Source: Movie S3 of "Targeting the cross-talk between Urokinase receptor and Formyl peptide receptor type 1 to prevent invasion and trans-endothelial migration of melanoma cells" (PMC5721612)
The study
The authors ask what the urokinase receptor (uPAR) and the formyl peptide receptor type 1 (FPR1) do in the movement of cultured human melanoma cells, and test RI-3, a peptide designed to interfere with signalling between the two receptors.

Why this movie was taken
It is the control of a wound-healing (scratch) assay. A confluent layer of A375 human melanoma cells in a 24-well plate was scratched with a sterile pipette tip and kept in growth medium plus diluents only, without RI-3; a companion movie shows cells given 10 nM RI-3. This is a single greyscale, transmitted-light view with no fluorescent marker described. One field including the scratched path was imaged on a Zeiss inverted microscope at 37 °C and 5% CO2, every 30 min for 24 h as stated; the file has 42 frames, fewer than that would give, so the exact time span is unsure. Original magnification 50x; no clock or scale bar is visible in the first and last frames.

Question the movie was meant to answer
How do A375 cells without the peptide behave around the scratch over time, and how does the size of the cell-free area change, if at all?

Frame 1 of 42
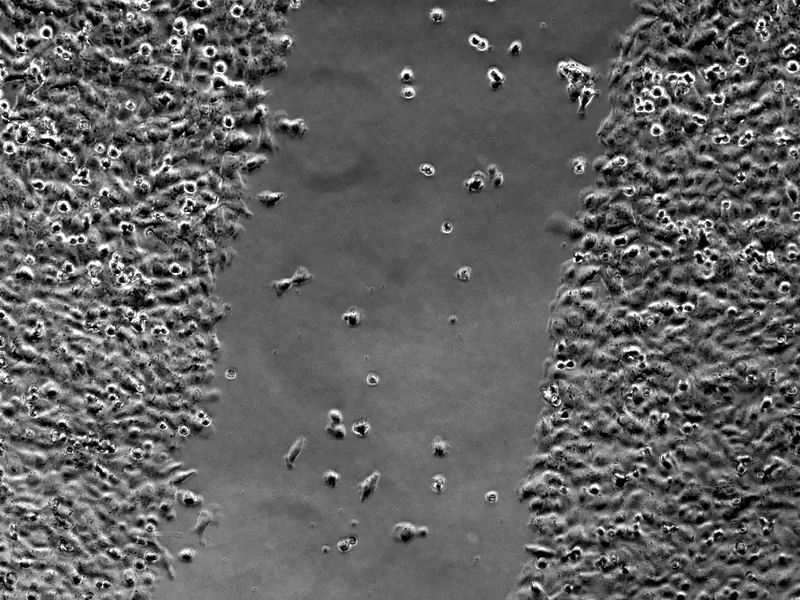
A375 melanoma cells form two dense sheets on either side of a strip that the pipette tip has stripped bare, so the cells along each margin have lost their neighbours on one side and gained free substrate. Cells at such an edge normally push out actin-driven lamellipodia, grip the substrate through integrins and pull forward, while division adds cells behind them; melanoma cells, often loosely joined, may also leave singly. In other work, uPAR focuses urokinase proteolysis at the cell surface and, lacking a cytoplasmic domain, signals through partners such as integrins and FPR1, which couples to G proteins and the actin cytoskeleton. This control leaves that crosstalk untouched, giving the baseline against which RI-3 can be judged.

The wound is still wide open, spanning roughly two-fifths of the field, and no advance can be judged from one frame. The margins are ragged, and a few edge cells already extend thin, flat protrusions into the gap. Scattered cells lie within it: the elongated ones are attached, while the round, refractile ones are probably survivors or debris of the scratch. Similar round cells dot both sheets and could be mitotic, dying or loosely attached; phase contrast alone cannot separate these.

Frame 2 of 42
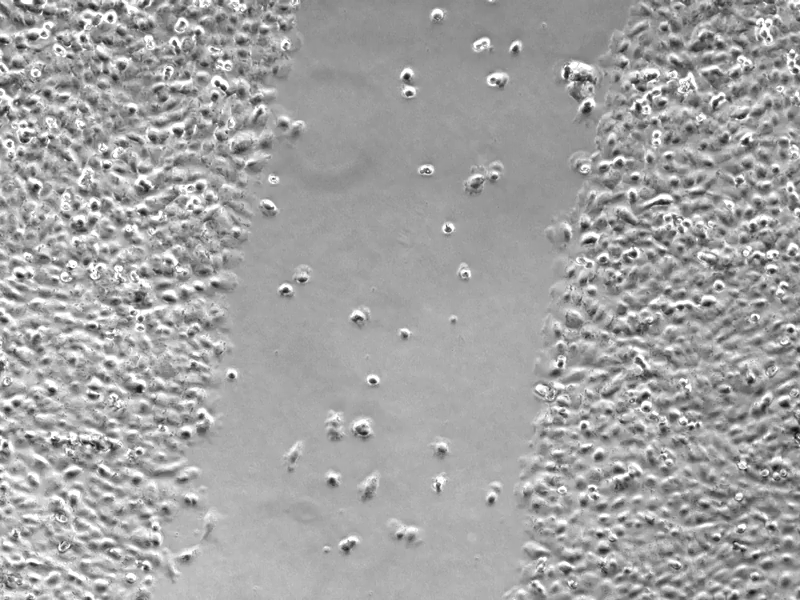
The edge cells have begun to spread into the free space, but the sheets have barely moved. In places along both margins, thin, flat skirts now extend slightly past the thicker cell bodies, and a few cells on the opposite margin have spread into rounded, fan-like shapes. This fits early lamellipodia, in which Rac- and Arp2/3-driven actin assembly probably pushes out the membrane before adhesions can carry the body forward. The gain is at most about a cell's width, and focus and contrast changed between frames, so the closure is only tentative.

Cells isolated in the gap change more. Near the first margin, two elongated cells joined by a narrow waist now sit as separate round bodies, and a spindle-shaped neighbour has rounded up. They have probably weakened their adhesion, though the pair could also be daughters finishing division. At least two small refractile bodies lie where the substrate was empty before, one in mid-gap and one by the first margin, so some bodies settle into the wound from the medium rather than being left behind by the scratch. Other stragglers hardly move, so they do little yet to fill the wound.

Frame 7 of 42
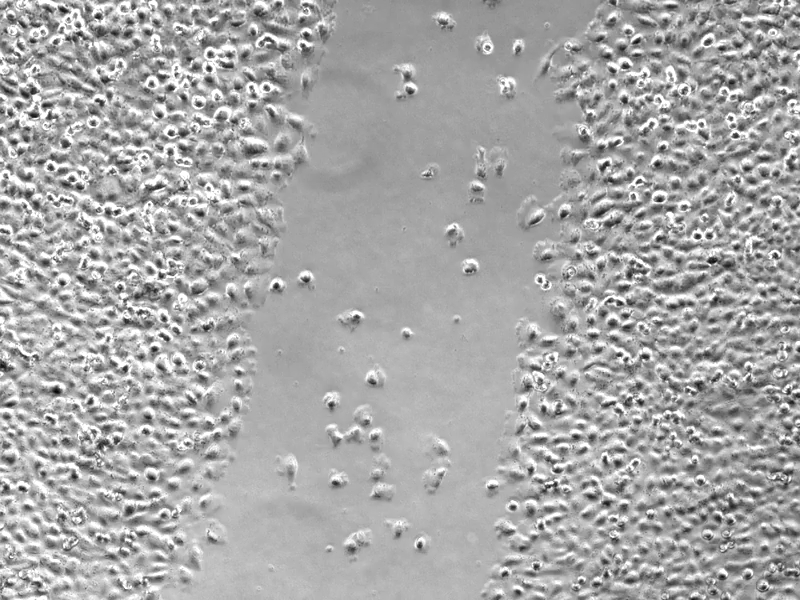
Both sheets are now closing the wound, which confirms the advance that was only tentative before. Each margin has moved forward by roughly one to two cell widths, narrowing the gap by about a sixth, steadily rather than in a burst. Edge cells stay broad and flat with thin skirts, and bodies follow them, so lamellipodia are probably now backed by adhesions and myosin contraction. The sheets remain dense behind the edge, so spreading and division may add to migration.

The cells advance unevenly. One fan-shaped cell has moved ahead of the second margin, nearly free of its neighbours, which fits loose cohesion. A refractile clump on that margin has flattened and dispersed, so at least some of its cells were viable. The first sheet has reached nearby stragglers and absorbed several. Others in mid-gap change shape but travel little; small groups have gained cells, probably by division, though crowding or separation could contribute.

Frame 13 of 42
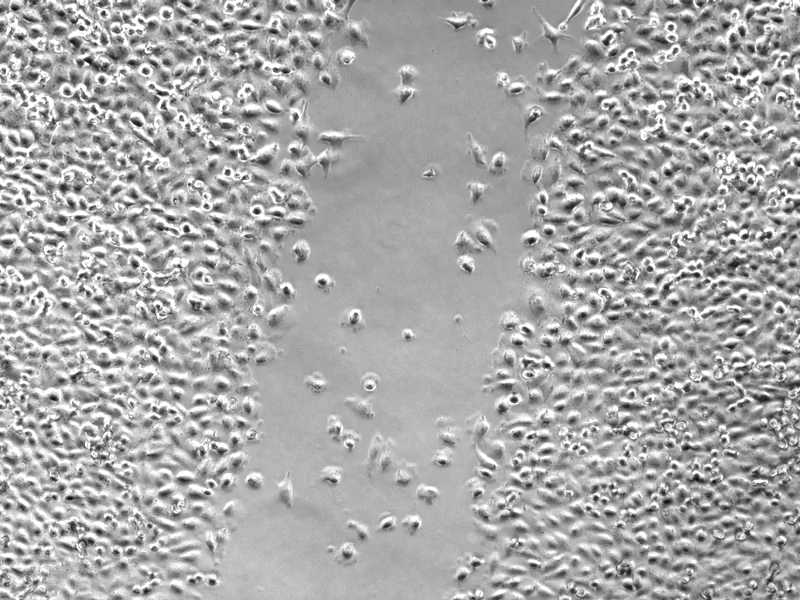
The sheets keep closing the wound at a steady pace: each margin gains about another cell width, and the gap narrows by about a fifth more. Immobile debris in mid-gap holds its place, so the advance is real movement rather than drift. The front rows look looser than the packed cells behind, as if leaders pull away faster than followers fill in.

Division is already visible at the front: on the second margin a cell rounds up brightly, becomes a doublet one frame later and re-spreads as two cells. New cells are thus added at the edge itself, while crawling carries it forward.

Individual cells now scout more clearly. The fan-shaped cell at the second margin has left its sheet, crossed a few cell widths and joined two stragglers. Near the first margin a cell has stretched out with long, thin processes, and near the second another has become star-shaped. Such shapes fit mesenchymal migration, with protrusion and adhesion outpacing rear retraction. Most mid-gap cells remain local but repeatedly reshape, so they are alive and attached without persistent direction. The movie cannot show whether uPAR–FPR1 signalling drives this.

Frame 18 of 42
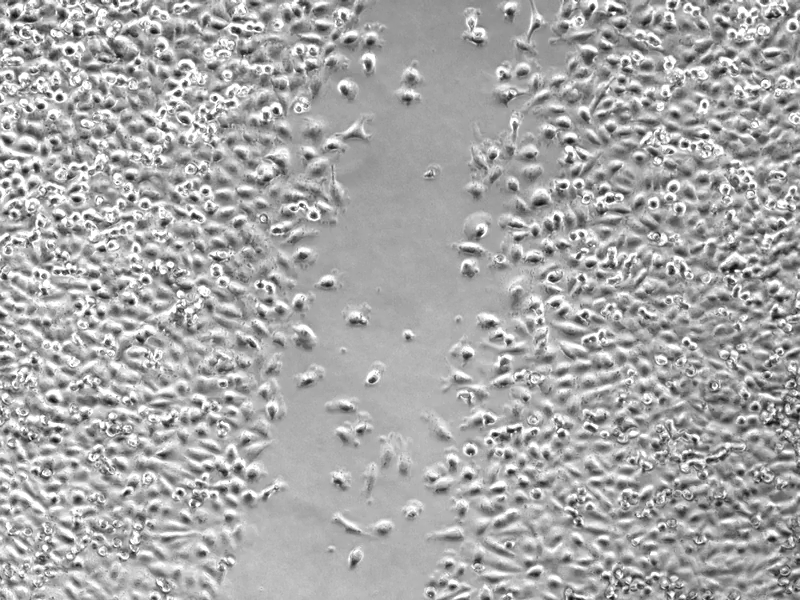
The sheets keep closing the wound, and the gap narrows by about another quarter with no sign of slowing. The second margin gains more, partly because it catches up with stragglers beside it and merges with them; these cells, which stayed local before, now become part of the front. The first margin advances mainly along its middle and hardly moves at one end, so local groups probably set the pace rather than a cable pulling the whole edge.

Single cells still switch shape. The stretched cell ahead of the first margin now carries a broad, fan-like front and has moved about a cell's length, probably by strengthening one protrusion over the others. A spindle-shaped cell near that margin rounds up and then spreads again as the sheet reaches it, so rounding need not mean death or division. Other rounded cells do divide: one on the second margin and one in the first front each become a touching doublet. Only small pockets are trapped behind the fronts, so spreading and division largely offset the area gained, but their shares cannot be separated here.

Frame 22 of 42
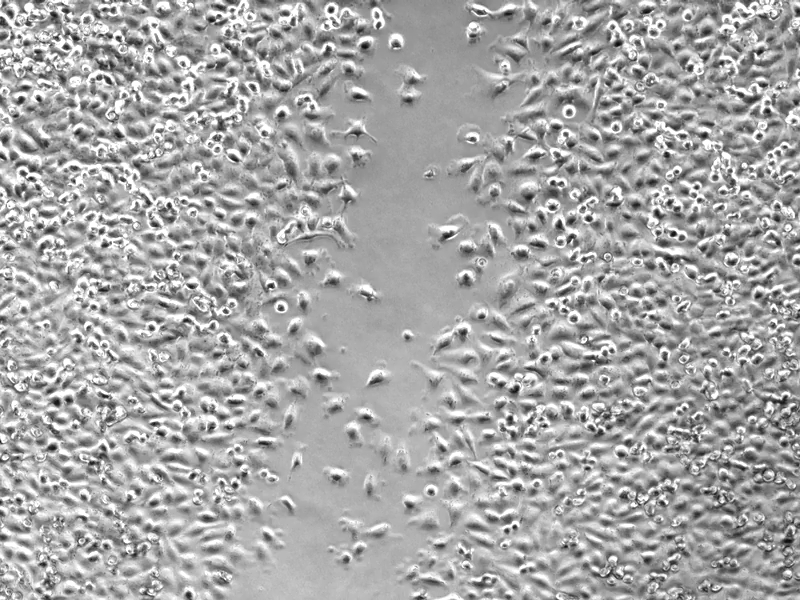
The sheets keep closing the wound at an undiminished rate, narrowing the gap by about a quarter, while debris in mid-gap stays put. The second margin again gains by absorbing stragglers, and at the first margin's lagging end a few spindle-shaped and rounded cells now move out ahead of the sheet. That stretch therefore was not unable to migrate; it probably lacked active leaders.

Leading cells still change polarity. The fan-shaped cell ahead of the first margin becomes star-shaped and gains little ground, so its neighbours catch up, which suggests that competing protrusions pull against one another. On the second margin, a broad, flat cell elongates and shifts about a cell length into the gap, as expected when one front wins. One mid-gap straggler also elongates and moves about a cell length, mostly along the wound, but most remain local.

Several cells round up brightly in and near both sheets, and at the first front one becomes a touching doublet within a frame. Mitosis therefore explains at least part of this rounding and supplies cells close to the edge, but the forward movement itself is migration.

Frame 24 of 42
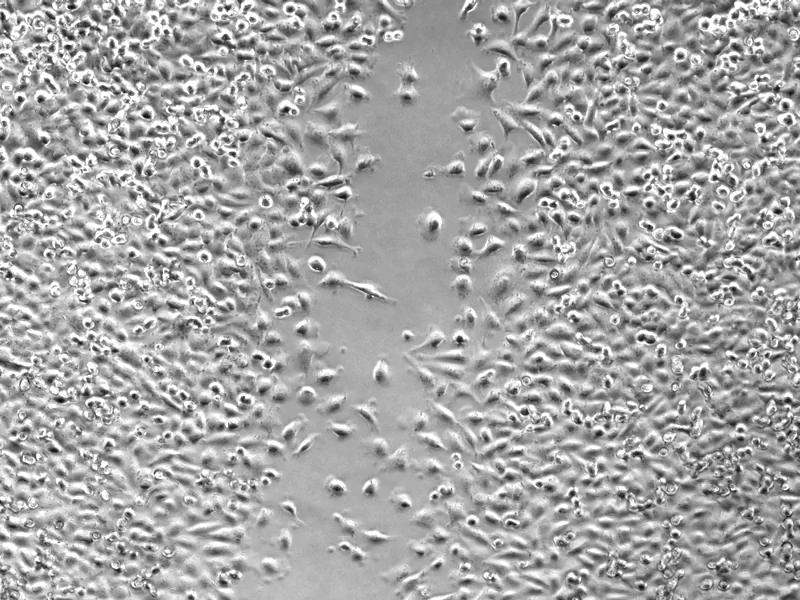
The sheets keep advancing at about the same pace, with the open area falling by roughly an eighth over this short interval, and cell division is conspicuous alongside migration. In the first sheet near its margin, a brightly rounded cell becomes two touching round cells that stay paired, and another round cell ahead of that margin also ends as a doublet. Both fit mitosis, and show that division keeps adding cells close to the front.

Ahead of the first margin, the straggler that had moved and compacted stretches into a long spindle pointing into the gap, its tail touching a cell behind it; probably its front advances faster than its rear adhesions release. Opposite, the broad leader elongates, separates from its neighbours, then becomes compact and refractile, perhaps retracting or preparing to divide.

A small bare pocket opens behind spreading cells at the second margin, so loosely joined leaders can outpace local filling. Most mid-gap stragglers remain local.

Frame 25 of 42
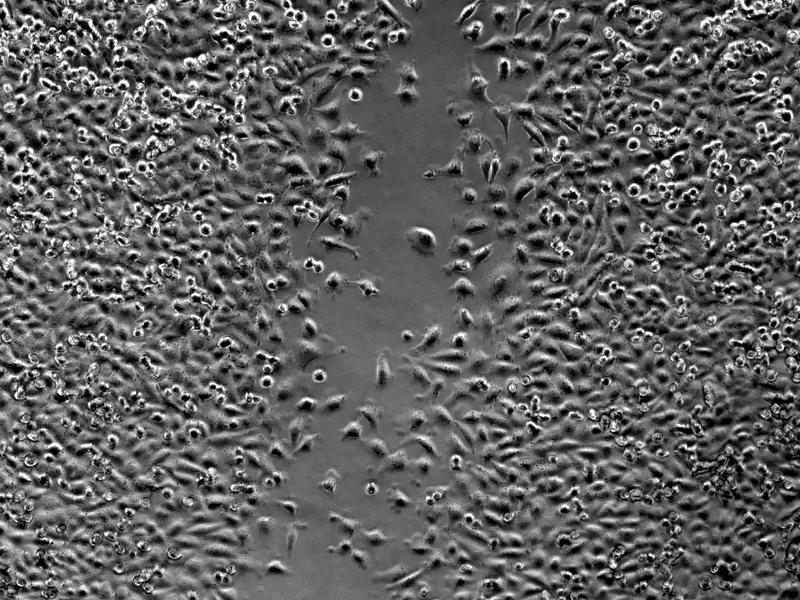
Cell division and shape change dominate this interval, while the sheets gain too little to measure. Just inside the first margin, one bright round cell becomes two joined round cells, and so does another ahead of that margin, supporting mitosis as the reason many cells round up here. A doublet from the previous frame now looks unequal, one half still bright beside a flatter cell; its daughters are probably re-adhering at different rates. Two more spread cells along this front have rounded brightly and may be entering division, pausing their crawling.

Leaders do not keep what they gain. The long spindle ahead of the first margin pulls its tip back and becomes compact and star-shaped, so its protrusion probably never gripped firmly. Opposite, the detached refractile cell has turned and moved about half a cell length deeper into the gap, while nearby debris stays put; it has not divided. The bare pocket persists.

The darker image reflects illumination or focus, not cell health.

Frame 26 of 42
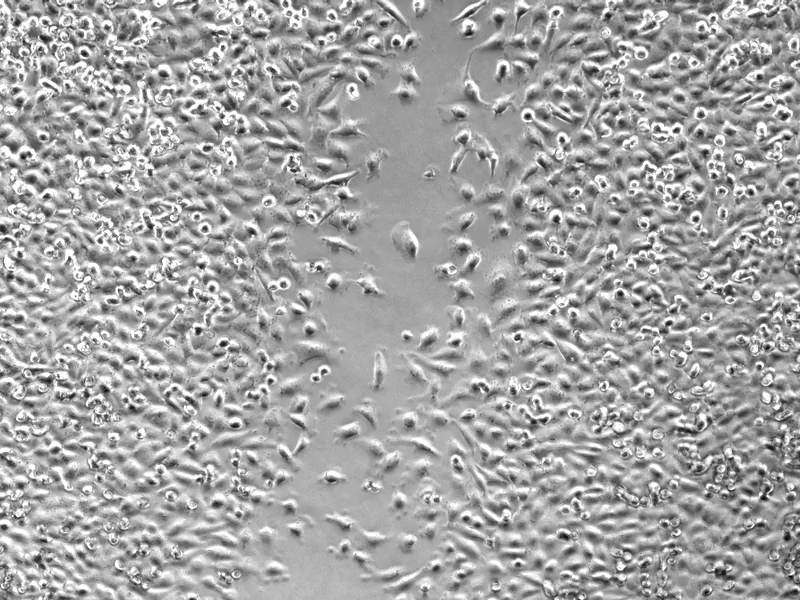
Leading cells reshape and advance one by one, and the open area falls by roughly a tenth, part of which may be the change in image contrast. The detached leader from the second margin has changed from a compact, refractile oval into a flatter, crescent-shaped cell with a broad front, about half a cell length further into the gap. It moved without dividing, so the earlier idea that it was preparing for mitosis now looks unlikely; it probably retracted, then rebuilt one dominant lamellipodium.

Of the two cells that rounded up along the first front, the one ahead of the margin has become two touching round cells, strengthening the case for mitosis. A doublet higher along that front has lost its clean round outline, probably as its daughters re-adhere.

At the second margin, several cells stretch into an arch around bare substrate, and another trails a long, thin process toward followers. Persistent contacts or slow rear release could explain both, and loosely joined cells open local spaces even as the wound fills.

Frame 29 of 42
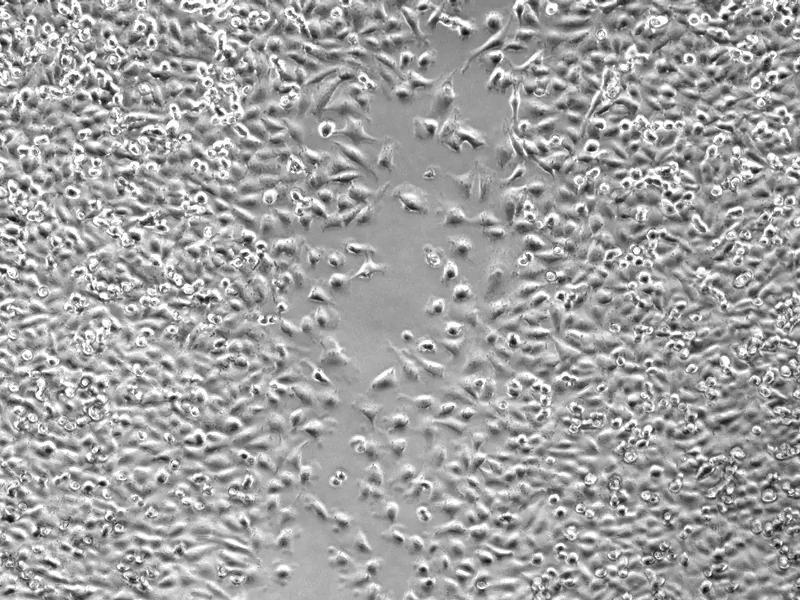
Division now adds cells inside the wound as the fronts begin to meet. In the lower gap, several attached stragglers round up brightly, become touching doublets about one frame later, then start to flatten. This complete sequence is much stronger evidence for mitosis than rounding alone, and shows that stragglers help fill the wound even when they travel little.

Migration narrows the open strip modestly and unevenly. The arch at the second margin collapses as its cells pull together and move into the gap, probably as rear contacts release; bare substrate persists behind them. Nearby, the cell with the trailing process advances almost to the first margin's leaders, so the free strip there is only about a cell wide, while the middle stays open.

The crescent-shaped leader briefly fans out, then narrows, travelling about a cell length mostly along the wound rather than across it. It is motile but not strongly guided once isolated; followers and crowding probably bias the margin cells more.

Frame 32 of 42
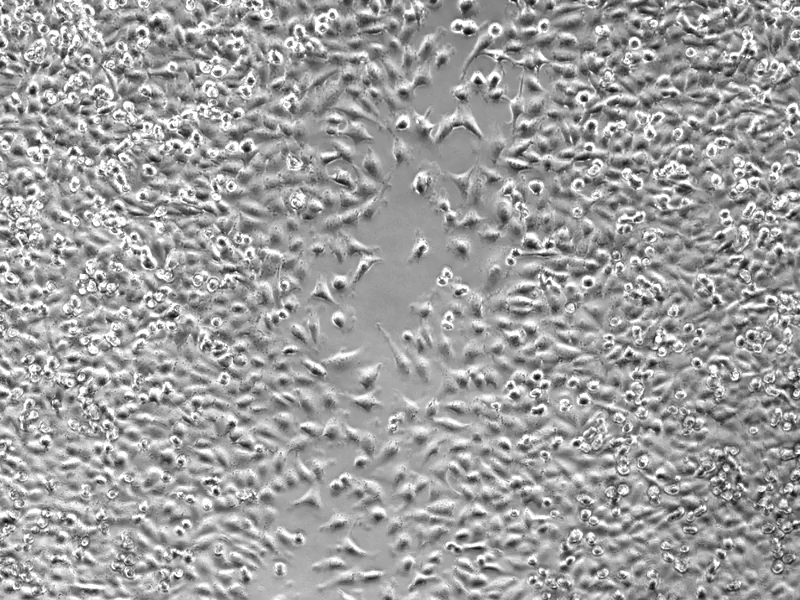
The wound is no longer one continuous strip. A375 cells from both sides now meet or nearly meet at several points, leaving separate bare pockets, the widest in the middle. Below this pocket, first-margin cells mingle with leaders and stragglers from the other side. Above it, a loose chain of angular cells almost spans the gap. Contacts form through individual cells rather than even edges, as expected for loosely cohesive migration.

Division supplies cells just where space remains. Beside the middle pocket, at least four cells near the second margin round up and become doublets, not all at once; the earliest pair is already re-spreading. A rounded cell at the first front also splits, then flattens.

The crescent-shaped leader spreads against the first margin, then moves back to mid-gap, where its leading edge reaches the piece of debris that had lain still there until now. In the last frame the debris is gone from its place and the leader is compact and bright with granules, so it has probably picked the debris up, by engulfing it or simply by sticking to it. Another small cell, which carries a ring-like refractile body on its back, elongates and shifts into the gap; the ring may be debris, but the cell beneath it is alive and crawling.

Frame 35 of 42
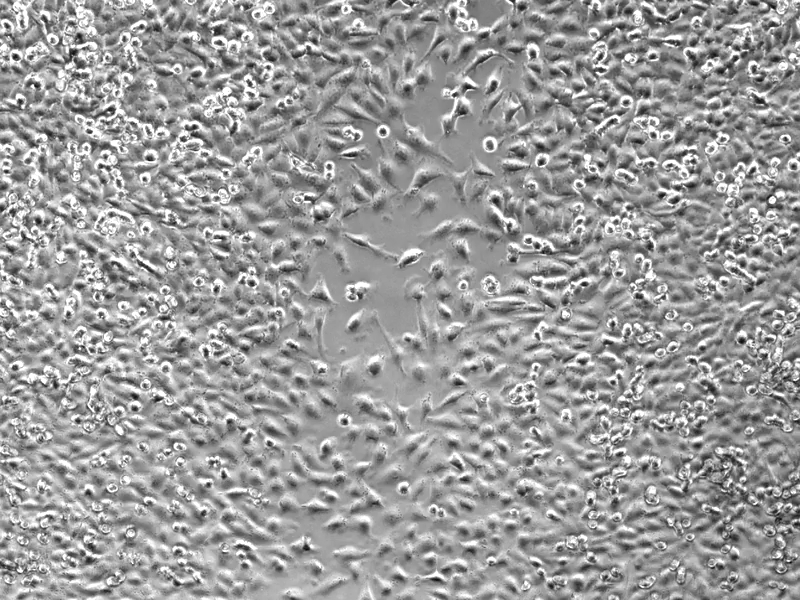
A375 cells are now bridging the middle pocket, splitting the last large bare area into smaller ones. A first-margin cell stretches into a long spindle and touches one of the two refractile cells in mid-gap, the one that had carried the ring-like body and has turned across the wound; the contact lasts into this frame. The other refractile cell, the former crescent-shaped leader, flattens among the angular cells above, still with a clump of bright granules on it, and helps to complete the chain that almost spanned the gap. Picking up debris has thus not stopped it from spreading.

Division continues beside the space. Several second-margin doublets have lost their bright outlines, probably as daughters spread, while at least two first-margin cells round up and become doublets. Two rounded cells higher up have not divided, so their mitosis is only likely. In the middle pocket, a star-shaped leader from the first margin contracts against a neighbour that rounds up and turns two-lobed, and together they now form one lobed, refractile cluster.

The lower gap is nearly covered by flat, loosely spaced cells, sparser than the original sheets. Closure therefore comes before full density, with spreading probably covering much of the remaining area. A few pockets, including the one higher up, stay open.

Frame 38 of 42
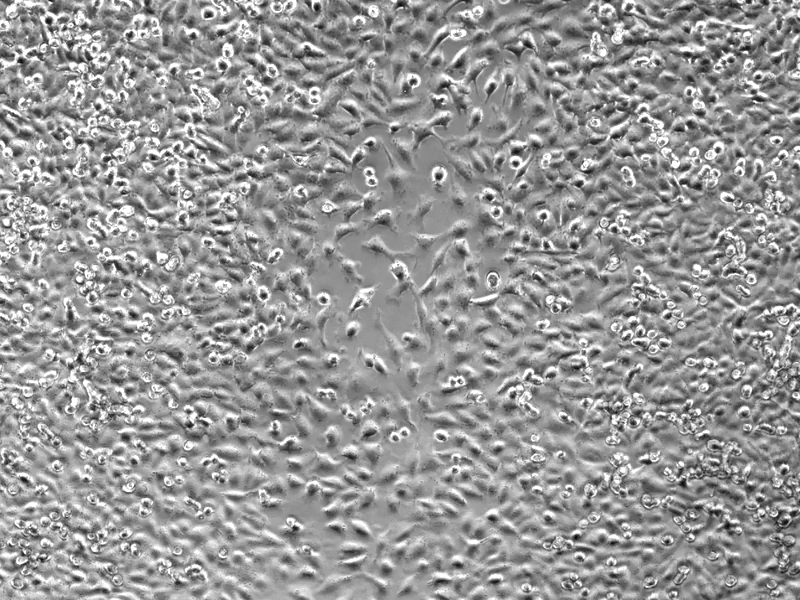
A375 cells keep dividing and re-spreading in the wound while the remaining bare area shrinks by about a quarter. The two rounded cells higher up that were only likely mitoses have become doublets, confirming that reading. Below the middle pocket, about five cells round up and then become doublets almost together in the last frame. They probably entered mitosis close in time by chance, as nothing here shows that their cycles are synchronised.

Closure is not one-way. The upper pocket largely fills as angular cells and daughters spread across it, yet bare substrate widens just below it, where spread cells thin out or round up. One of these is the leader carrying bright granules: it rounds up with them attached and is still undivided a frame later. The spindle bridging the middle pocket shortens and pulls away from its refractile partner, which now lies against cells from the second margin, so that bridge was temporary. Nearby, the lobed cluster made by a star-shaped leader and its rounded neighbour flattens into a star-shaped, then elongated outline, so its cells have re-adhered. Small middle pockets persist, while the lower gap becomes more crowded.

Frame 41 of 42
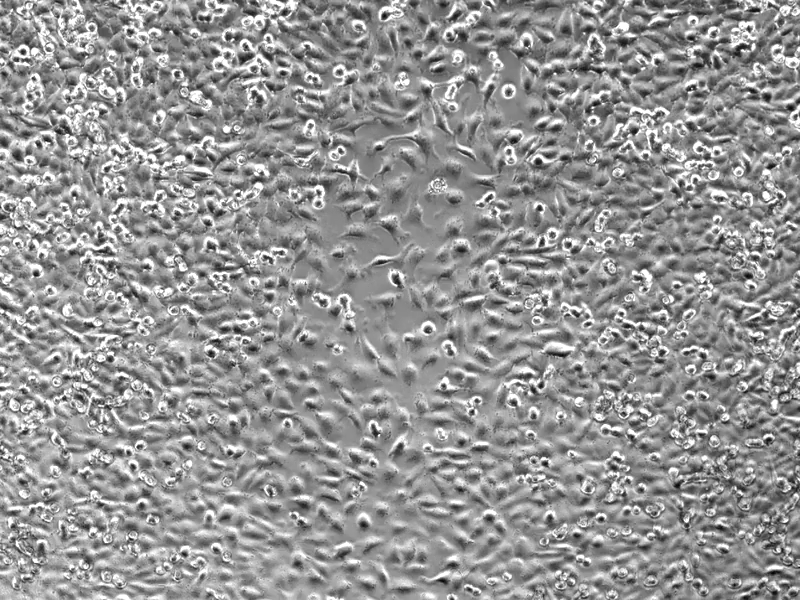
Divided cells re-spread in the wound, while the remaining bare pockets shrink, shift and split. Below the middle pocket, most of the doublets seen last time have lost their bright outlines, new cells round up and split among them, and flat cells now nearly cover the lower gap. One pair of daughters has stretched end to end, joined by a thin bridge that lasts through this interval, probably a midbody not yet cut while both cells already crawl apart. In the upper opening, a doublet's site becomes occupied by spread, angular cells, probably its daughters. The formerly lobed cluster in the middle pocket rounds up with a ragged outline and then looks lobed again, which could be division, retraction or blebbing.

Not every rounded cell succeeds. The leader carrying bright granules has now stayed round for about three frames, whereas dividing cells here usually split within about one; it then becomes irregular and granular, a shape that fits apoptotic blebbing. In other cells a prolonged mitotic arrest can end in caspase-driven death (PMC5278668), but here neither mitosis nor death has a marker, so this is only likely.

Toward the upper end, cells draw apart or round up and expose fresh substrate, so patches still reopen. The control wound is largely closed, but sparse in its centre.

